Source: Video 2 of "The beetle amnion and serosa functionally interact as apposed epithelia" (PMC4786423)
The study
Insect embryos develop inside two thin epithelia, the inner amnion and the outer serosa, which open and withdraw from the embryo late in embryogenesis. The authors use fluorescent transgenic lines, live imaging and RNAi to study how the two tissues are arranged and what each does during this process.

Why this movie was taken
To follow the amnion in a living embryo through late development. The embryo is from enhancer trap line HC079, with no RNAi described; EGFP (shown in grey) labels the amnion, including nuclei and cell outlines. The line also has restricted late embryonic expression in legs and body segments. Single lateral view, anterior left, dorsal up. Each frame is a maximum intensity projection of a 77 µm stack (7 µm steps, structured illumination, gamma 0.7), one every 7 min for 9.9 h at 24°C. The printed clock gives minutes relative to tissue rupture, set as 0. Scale bar 100 µm.

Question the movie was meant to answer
What do amnion cells look like in different regions, where does the tissue open, and how does it move afterwards?

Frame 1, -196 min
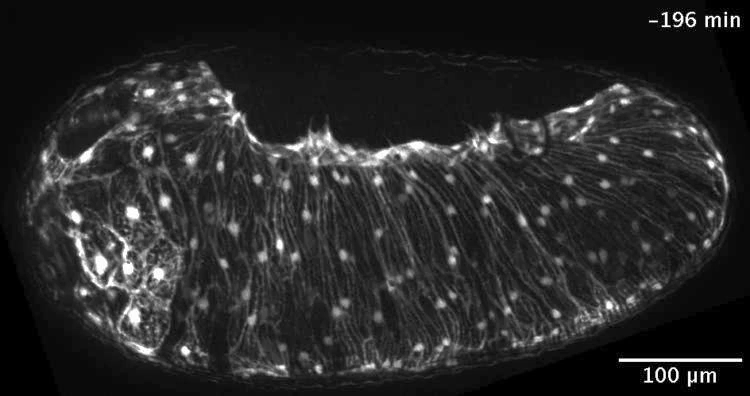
A beetle embryo is lying inside its two extraembryonic epithelia, a little over three hours before they open. The outer serosa, not labelled here, lines the eggshell and encloses both embryo and yolk. The inner amnion covers the embryo's ventral and lateral surfaces over a fluid-filled cavity and joins the embryo at its dorsal margin. Known from other work, late in embryogenesis the two tissues lie against each other, rupture, and contract dorsally over the yolk as the flanks advance to close the back. HC079 EGFP shows amniotic nuclei and cell outlines, so the film can test whether the amnion is regionally specialised, where it opens and how it folds back.

For now the amnion looks continuous, with no visible gap. Along the trunk, widely spaced nuclei sit among fine lines running dorsoventrally, consistent with a thin sheet of elongated cells, though some lines may be wrinkles. Near the anterior ventral head, a patch of cells carries stronger EGFP, larger, brighter nuclei and a reticulated texture, so the tissue is already not uniform. The dark dorsal region is yolk, still uncovered by labelled tissue. Bright, spiky projections at its border suggest cell protrusions or points under tension; one frame cannot separate these.

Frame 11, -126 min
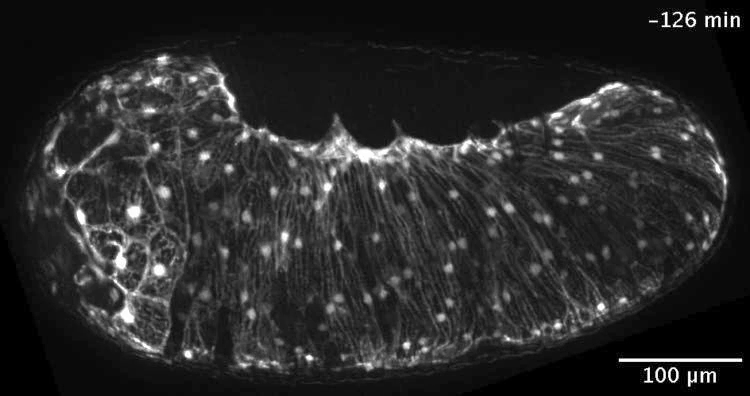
The amnion remains closed, but its regional differences become sharper. At the anterior ventral head, the strongly labelled cells change from a ragged mesh to rounded or polygonal compartments with clear outlines, and small dark, bright-rimmed spaces appear among them. A continuous cell border now separates this territory from the trunk, and polygonal outlines spread dorsally over the head. These cells are probably rounding up or redistributing membrane and cytoplasm. The dark spaces could be vacuoles or thin areas, and nothing here shows that they are holes. Trunk cells keep their dorsoventral lines and spaced nuclei, as expected of a sheet still stretched around the embryo.

At the yolk border, clusters of small spikes resolve into a few sharp peaks; the largest persists for most of the interval. This favours stable points of traction, perhaps attachments to yolk or serosa, over short-lived protrusions. The border itself barely advances dorsally, so remodelling within the amnion precedes its large-scale withdrawal.

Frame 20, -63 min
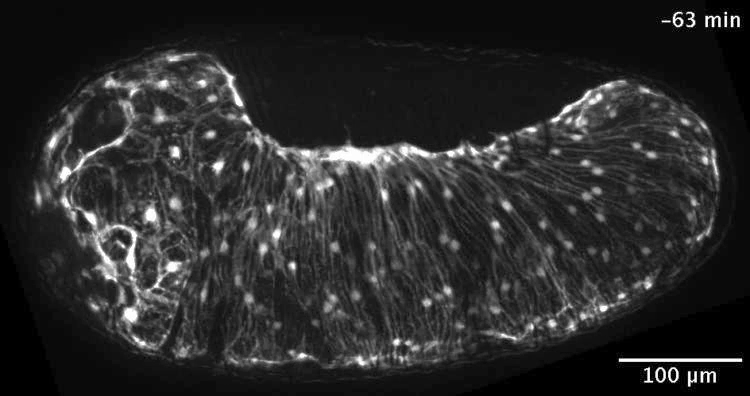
The amnion is still closed an hour before rupture, but tension at its dorsal margin seems to be redistributing. The tallest peak over the yolk keeps its height until about -98 min, then shortens steadily by about 20 µm over the next 35 min, leaving a smoother edge with a dense EGFP band at mid-trunk. Its earlier stability still fits a local traction point, which now probably releases slowly or is drawn in as the edge tightens. Contractile actomyosin could do this, but HC079 does not report it. The margin itself makes no dorsal progress, and trunk cells keep their dorsoventral lines.

At the anterior ventral head, cell outlines consolidate into thick, bright rims around dark spaces, most clearly from -70 min, while the finer mesh is lost in places. These cells are probably contracting or rounding, which makes this region a candidate opening site, though no tear is visible. The head–trunk boundary also becomes more angular beside a darker strip, suggesting local strain or a fold.

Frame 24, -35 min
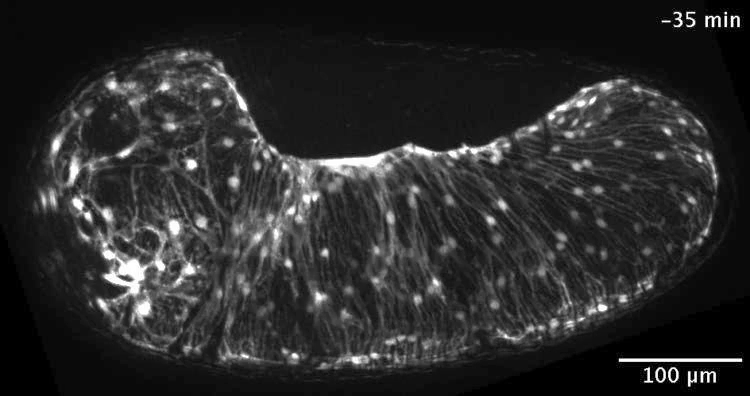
The amnion is gathering locally at the anterior ventral head, about half an hour before rupture. Rounded, bright-rimmed compartments persist until about -49 min; then EGFP accumulates at their anterior edge, and by -35 min part of this territory has condensed into an intense focus with strands radiating from it. Cells here are probably contracting and drawing in their neighbours, which strengthens the case for this region as the opening site. Brightness could also rise where membranes pile up or fold, and no clear tear is visible.

Neighbouring head nuclei shift posteriorly by roughly 20 µm, more than the nearby dorsal margin does, so whole-embryo movement alone is a poor explanation. Cell borders above the focus straighten into long lines, and anterior trunk cells gather into an oblique bundle reaching toward the dorsal margin, as if strain now runs across the head–trunk boundary. At mid-trunk the margin sharpens into a smooth, taut-looking band, consistent with rising tension, while more posterior trunk cells change little.

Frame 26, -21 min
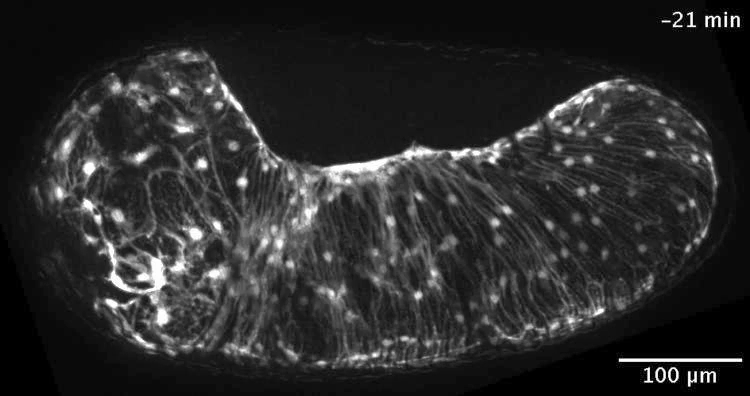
The anterior ventral amnion is probably still contracting, and the condensed cells are now reorganising into a cord-like edge. The intense EGFP focus first gains a small bright-rimmed pocket at about -28 min. By -21 min it has moved roughly 20 µm posteriorly and drawn out into a thick, curved cord around a darker space facing the anterior pole. The large rounded compartment just above it breaks up into arcs. This could be an early local opening or cells folding around a recess; the projection cannot tell which, and the clock places rupture later.

Neighbouring head nuclei travel posteriorly with the focus, while the dorsal head edge stays nearly in place, so the ventral head amnion is moving relative to the rest. Some head borders now bow into an arch while others stay straight, suggesting uneven strain. The anterior trunk cells remain gathered at the head–trunk boundary, and the dorsal margin stays taut without advancing over the yolk.

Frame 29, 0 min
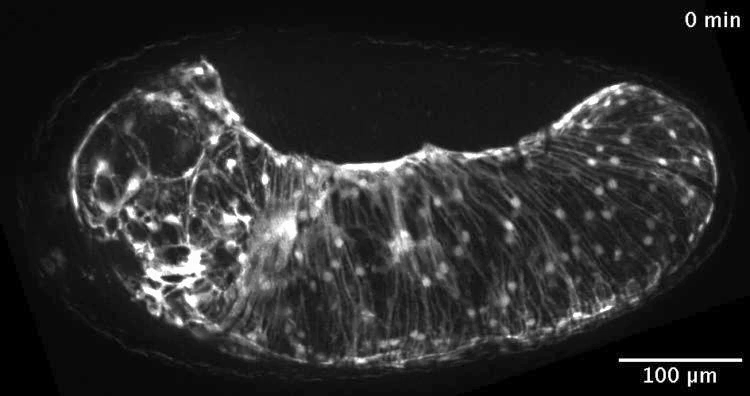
The amnion opens at the anterior ventral head, and the tissue there recoils within a single 7-minute interval. Until -14 min the cord holds its curved shape; by -7 min it has broken into short arcs and a separate posterior clump, so the cord was probably failing under load. At 0 min the whole labelled head front has drawn back about 30 µm from the anterior pole, and bunched cells there form stacked transverse strands with narrow dark gaps between them, probably the edges of the new opening. This supports the earlier opening-site prediction, though the exact tear edge is lost in the projection.

Many of the bright nuclei that capped the anterior head are gone from there, and smooth arcs now outline large rounded areas, probably amnion drawn tight over the bulging head lobes. Anterior trunk cells bunch into a dense focus at the head–trunk boundary, and the dorsal head edge crumples. The mid-trunk margin and posterior amnion move far less, by roughly 3–7 µm, so rupture relaxes the tissue locally first, before any general withdrawal.

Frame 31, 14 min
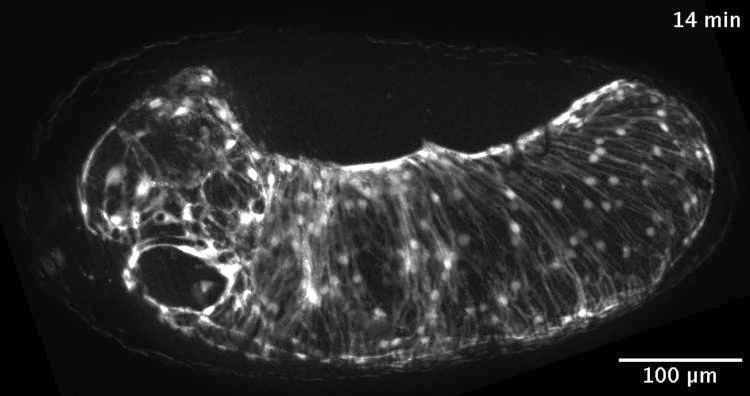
The amnion now has a clear, rimmed hole at the anterior ventral head, and surrounding tissue is probably pulling it open. Within the stacked strands, a dark slit becomes an oval about 55 µm long by 7 min and nearly 80 µm by 14 min. Amniotic tissue still bounds it on nearly all sides, which confirms that the strands were the forming rim.

The rim is bright and thick, especially dorsally and posteriorly, as expected if cells bunch at the free edge. Any actomyosin cable there would tend to close the hole, so its widening implies that outward pull from neighbouring amnion or serosa dominates. A faint body inside may be an underlying head part or appendage.

The dense focus at the head–trunk boundary disperses, and strands gather farther posteriorly and ventrally, suggesting that load shifts into the trunk. The mid-trunk margin and posterior amnion still barely move.

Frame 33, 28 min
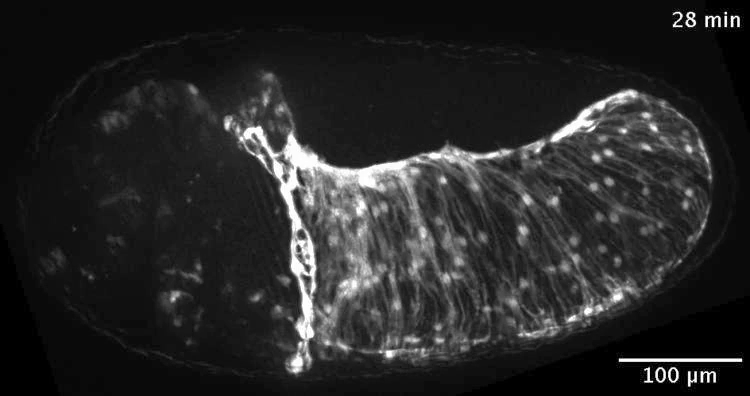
The amnion snaps off the head, its small hole becoming one free edge that crosses the embryo's flank. The hole first grows modestly, to about 100 µm by 21 min, while its anteroventral rim thins and shows gaps. In the next 7 minutes the head covering sweeps back, its front travelling well over 100 µm. Such an abrupt step suggests the rim gave way and stored tension was released. The unlabelled serosa may have opened or begun contracting at the same time: in the same study's high-speed recordings, head amnion retreats, nearly pauses for about 5 min, then moves again in the same minute as the serosa starts to withdraw, although the two tissues were filmed in separate embryos.

The head amnion piles into a thick dorsoventral cord at the anterior trunk and a small dorsal flap. Rounded compartments within the cord suggest compacted cells or folds. The exposed head keeps only faint patches, probably embryonic expression; its large arcs vanish with the sheet, as expected of amnion.

Anterior trunk amnion bunches behind the cord and the mid-trunk dorsal peak shifts about 15 µm posteriorly, while posterior cells stay stretched: withdrawal is progressing from anterior to posterior.

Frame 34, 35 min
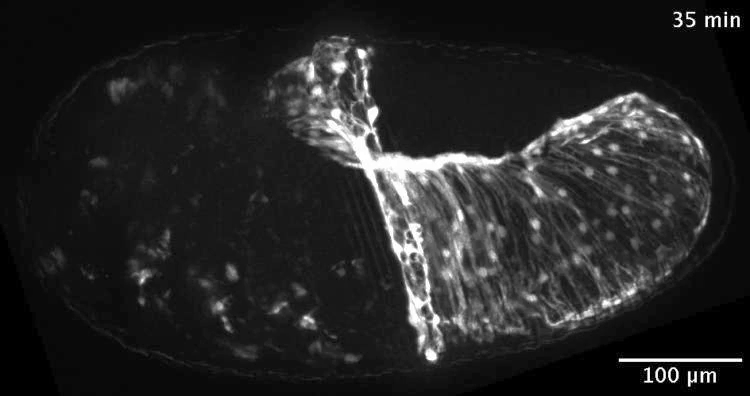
The amnion peels off the anterior trunk, its free edge sweeping posteriorly faster ventrally than dorsally. In 7 minutes the ventral end of the cord travels roughly 100 µm and its dorsal junction only about 60 µm, so the edge tilts. The dorsal end is probably slowed by its connection to the embryo's margin.

The cord broadens into a two-sided strip with rounded compartments between its borders, consistent with the edge rolling or folding as it collects cells. Trunk amnion shortens by about a quarter along the body axis, mostly anteriorly, while posterior cells remain stretched. The dorsal flap becomes a large fan reaching toward the dorsal eggshell, its lines converging on the cord. Head amnion is therefore folding up over the dorsal side, probably helped by pull from the unlabelled contracting serosa.

The uncovered flank shows patchy EGFP, probably embryonic legs and segments. The evenly spaced faint lines beside the cord are more likely an imaging echo of the bright moving edge than folds in the embryo.

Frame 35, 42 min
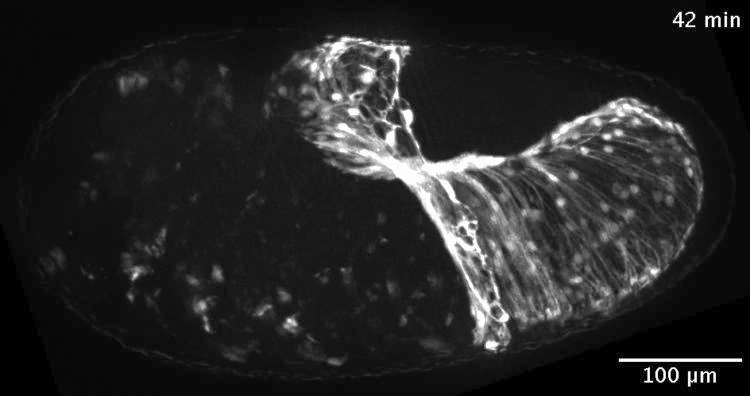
The amnion keeps peeling off the trunk, but more slowly: the ventral end of the cord travels about 55 µm in this interval, roughly half the previous step, and the dorsal junction about 45 µm. The ventral end still leads, so the edge slants further and bows into an arc. Its anterior border is smooth and taut while the posterior border keeps a chain of rounded compartments, which fits a folded edge with compacted cells on one side. Ventrally, the remaining trunk sheet loses about another quarter of its length, and its stretched cells and nuclei crowd together.

The posterior dorsal peak now shifts about 10 µm anteriorly and the rear of the tissue draws away from the eggshell. The amnion therefore no longer gathers only from the front; the embryo's abdomen may be moving too. The dorsal flap extends posteriorly over the yolk as a polygonal mesh, and the dense mid-trunk margin shortens, probably pulled dorsally by the unlabelled serosa.

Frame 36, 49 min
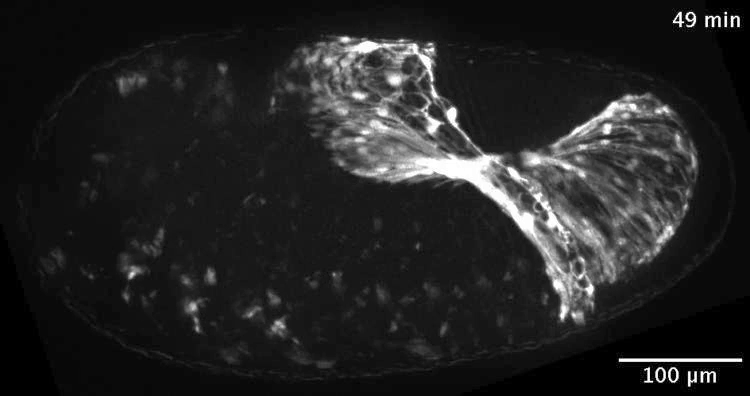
The amnion keeps peeling toward the abdomen, and the slowdown I noted at 42 min was brief. The cord's ventral end travels about 70 µm in this interval, its dorsal junction about 50 µm. The ventral end also rises dorsally as it rounds the abdomen, so the edge lies more obliquely. Ventrally, the remaining sheet loses roughly half its length, while its posterior boundary moves little: the amnion is collapsing toward the rear rather than sliding as a unit. Its stretched cells now run obliquely, fanning out from a narrow dorsal waist.

The dense EGFP that marked the mid-trunk margin behind the junction now lies mostly ahead of it, continuous with striations of the enlarged dorsal fan. Trunk amnion is therefore probably passing through the junction and folding over into the dorsal flap. The polygonal mesh advances posteriorly over the yolk, probably pulled by the unlabelled serosa. Newly bared flank shows spaced EGFP patches, probably segmental embryonic expression.

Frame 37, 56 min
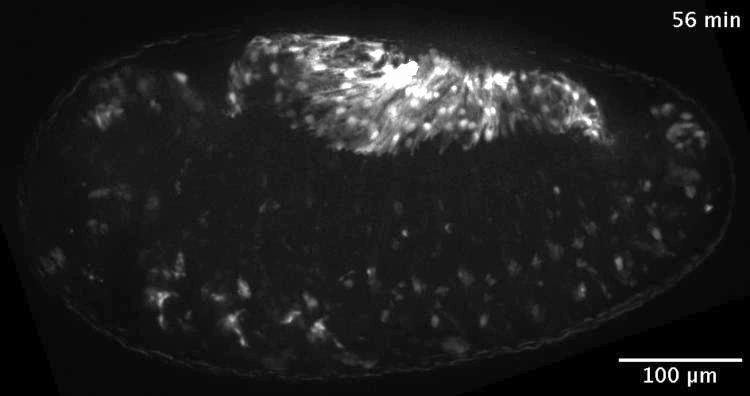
The amnion clears the abdomen within this single 7-minute interval and now lies entirely on the dorsal side, the fastest step since it left the head. The cord, narrow waist and posterior sheet are all gone. If the ventral end of the cord followed the rest, it travelled well over 130 µm. Stored tension was probably released as the tissue slipped off the abdominal tip, helped by the unlabelled contracting serosa.

The folded amnion forms one continuous cap about 300 µm long over the yolk, with crowded nuclei. Its cells radiate from an intense dorsal focus, probably the compacted remains of the cord or neighbouring folds. The fringed ventral border is probably the connection to the embryo's flank, with the free edge now turned dorsally.

The abdomen is exposed to its tip, with spaced, probably segmental EGFP. Ventral leg-like patches shift roughly 35 µm posteriorly, suggesting that the embryo also repositions as the covering leaves.

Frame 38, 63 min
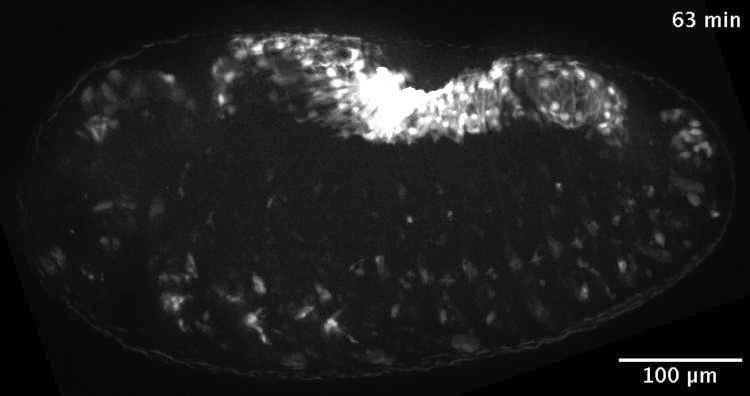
The amnion is now compacting at mid-trunk, and its dorsal edge sinks inward there. The cap narrows from about 75 to 40 µm where the edge dips, mostly because that edge drops by 25–30 µm. The earlier dorsal focus grows into a dense, saturated mass in which cells can no longer be separated, and anterior cells still point toward it. The unlabelled serosa, probably condensing in the dip and drawing the attached amnion inward, would explain this. Crowding and overlap could account for the brightness without new EGFP expression.

The two ends respond differently: each extends about 12 µm outward, and the posterior end forms a rounded lobe with lined cells and nuclei around its rim. Yolk squeezed from the pinched middle may make it bulge.

The ventral border at mid-trunk rises about 10 µm, as do spots on the flank below, suggesting that the embryo's flank is advancing with the amnion toward back closure. Leg-like patches continue posteriorly by 10–15 µm, slower than before.

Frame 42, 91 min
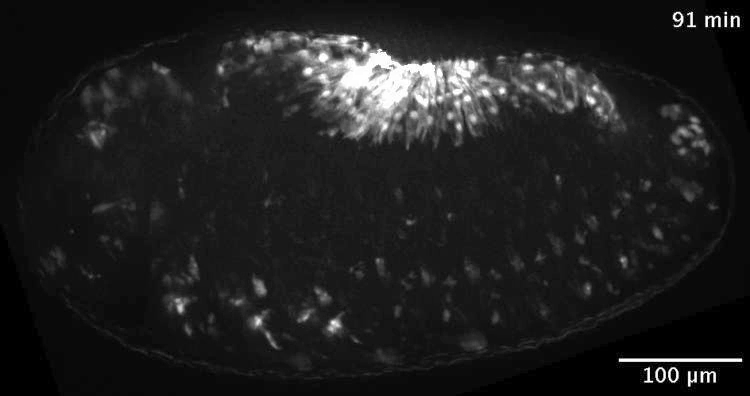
The amnion at mid-trunk spreads out again, and its cells draw out into long spindles. The dorsal dip lasts until about 70 min, then its edge rises roughly 14 µm by 77 min and more slowly to about 22 µm by 91 min. The inward sinking I described at 63 min was therefore transient. As the saturated mass loosens, individual cells and nuclei fan out from a thin dense dorsal rim, so much of its earlier brightness probably came from overlapping, folded tissue.

The ventral border becomes a fringe of tapered tips, as expected if cells are stretched between the embryo's flank and a dorsal pull, probably from the unlabelled serosa. Yolk refilling the dip could also spread them. The rounded posterior lobe flattens, fitting redistribution of yolk.

Flank spots and the ventral border do not advance dorsally, so the flank advance suggested at 63 min has paused. Leg-like patches shift only a few micrometres: for now the amnion reshapes without much back closure.

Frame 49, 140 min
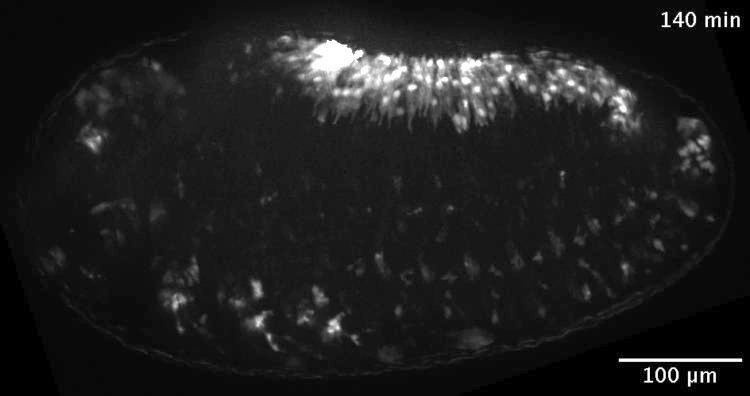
The embryo is closing its back again: the flank advance that had paused at 91 min resumes, mostly after about 112 min. Flank spots at mid-trunk rise by 8–10 µm, and the amnion's fringed ventral border rises by roughly as much or slightly more. The two tissues are therefore probably moving up together, as expected if the amnion stays joined to the flank. The dorsal rim stays almost level, so the cap narrows and its cells shorten or pass over the dorsal midline, out of view.

The amnion also shortens at its front. The anterior arm draws back about 40 µm, while the broad saturated rim splits: its posterior part disperses into resolvable cells, and its anterior part compacts into a plug lying about 35–40 µm farther forward. Folded amnion is probably being drawn into this plug by the condensing serosa, which is unlabelled; brightness alone cannot show internalisation. The posterior lobe extends about 12 µm toward the abdominal tip, while leg patches barely move.

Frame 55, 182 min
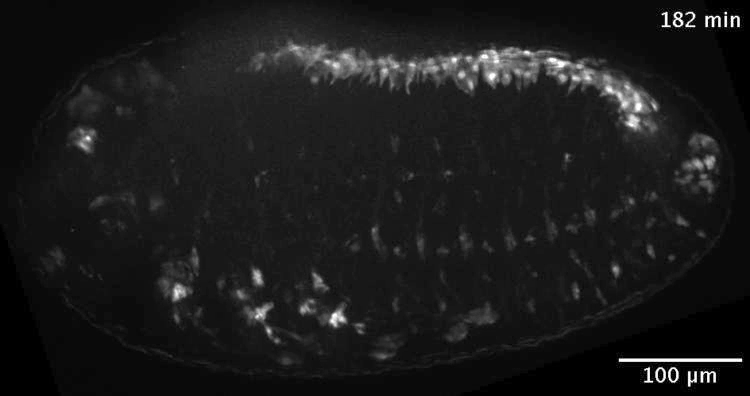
Back closure speeds up: the embryo's flank advances dorsally at roughly twice its earlier rate, and the amnion's fringed ventral border rises with it. At mid-trunk, both flank spots and border climb about 28–30 µm, strengthening the case that the tissues remain joined. Lower segmental spots rise only about 20 µm and leg patches about 5 µm, and many flank spots lengthen dorsoventrally, so the flank is probably stretching upward rather than the whole embryo rolling.

The dorsal rim stays nearly level, leaving the visible amnion about half its former height. Its cells must be shortening, passing over the midline or being internalised.

The saturated plug shrinks between 154 and 168 min and is gone by 175 min, with a brief inward notch just behind it at 168 min. This fits amnion sinking into the yolk with the unlabelled serosa, but unfolding or movement out of view remains possible. The anterior arm's retraction partly reverses, by about 15 µm, perhaps as that pull relaxes.

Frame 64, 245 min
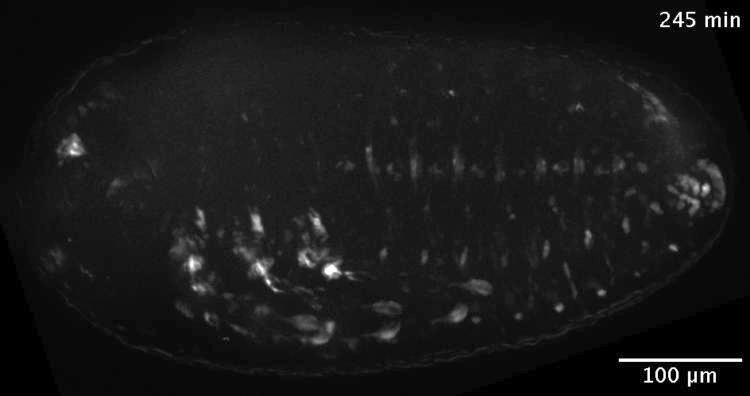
The amnion leaves view from front to back as closure nears completion on this side and the embryo probably also begins to roll inside its eggshell. The labelled strip thins to a narrow dorsal line by about 203 min, its anterior half is gone by 224 min, and only a faint posterior patch remains ahead of the abdominal tip at 245 min. Known from other work, amniotic cells constrict out of the dorsal surface and die as the flanks meet (PMC3828757); here, rolling the tissue over the dorsal midline could equally hide it, so its disappearance alone does not prove closure.

Mid-trunk flank spots rise about 65 µm, more than half of it after 224 min. Unlike before, leg patches rise too, the middle and hind legs by nearly 40 µm and the front leg by about 24 µm, and more paired ventral patches appear, perhaps the opposite legs. The flank's extra rise fits continued stretching, whereas the shared part suggests rotation. The head patch, probably the eye, instead sinks slightly, and the abdominal cluster shifts about 17 µm ventrally, so the body probably twists or bends as well. Muscle is an unlikely driver, since twitching was first seen roughly 7–8 h after rupture even at 30°C (PMC4117572).

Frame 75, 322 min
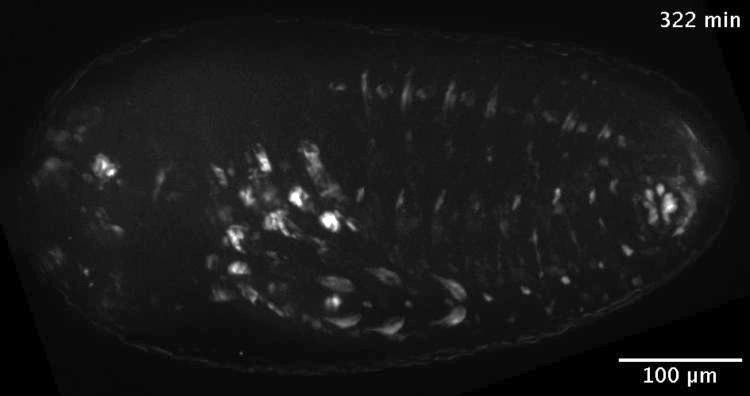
The embryo is now rolling and probably bending ventrally inside its eggshell, with almost no recognisable amnion left. Mid-trunk flank spots rise about 60 µm dorsally, mostly before 280 min, then nearly stop by 308 min. Middle and hind leg bases rise about 40 µm with them, the front leg about 20 µm, and further patches come into view ventrally. This shared movement strengthens the case for rotation over flank stretching alone. Rear flank spots rise only about 25 µm, and the head patch, probably the eye, moves about 16 µm ventrally, so the trunk also twists. Leg tips barely rise, suggesting the legs change posture as their bases turn.

Meanwhile, the head patch moves steadily about 25 µm posteriorly and the abdominal cluster about 28 µm anteriorly, bringing them roughly 10% closer, and both sink ventrally. The anterior row of dorsal flank spots closes up by only about 3–5%, so bending toward the ventral side explains this better than whole-body shortening. Ventral flexure is known at this stage and accompanies head reshaping (PMC3828757).

The last posterior amniotic patch fades; streaks near the abdominal tip may be embryonic or residual amnion. Absence of dorsal signal fits completed withdrawal, but closure itself is not visible.

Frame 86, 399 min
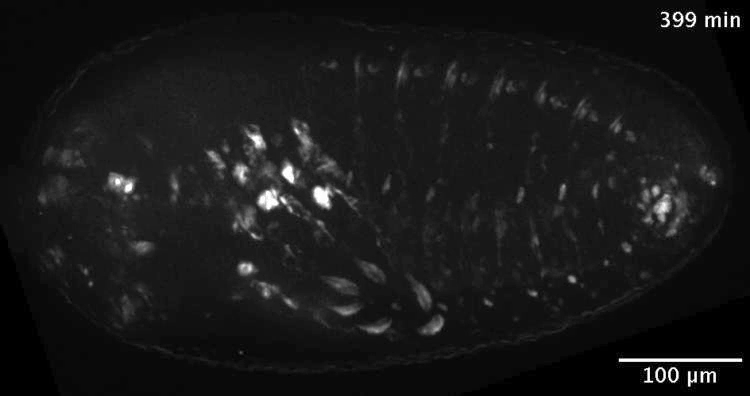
The embryo's rolling is winding down, and its trunk is now reshaping more than it turns. Near leg bases rise about 20 µm, over half of it before 350 min, while dorsal flank spots rise only about 14 µm. The lowest leg-base spot keeps its level, so the thorax is stretching, or its legs are repositioning, rather than turning rigidly. Hind leg tips draw about 20–25 µm anteriorly as slender EGFP strands along the legs become longer, consistent with legs changing posture or extending; smooth drift over an hour argues against brief muscle twitches.

The head patch still moves ventrally and about 14 µm posteriorly, mostly before 364 min, so head and trunk remain twisted. The abdominal cluster roughly holds its place while the dorsal flank spots spread apart by roughly 5–10%. The dorsal side therefore lengthens as the head and abdomen draw slightly closer, which supports ventral bending.

The streak at the abdominal tip has faded, leaving a small spot there, probably embryonic. No recognisable amnion remains, consistent with lasting withdrawal.

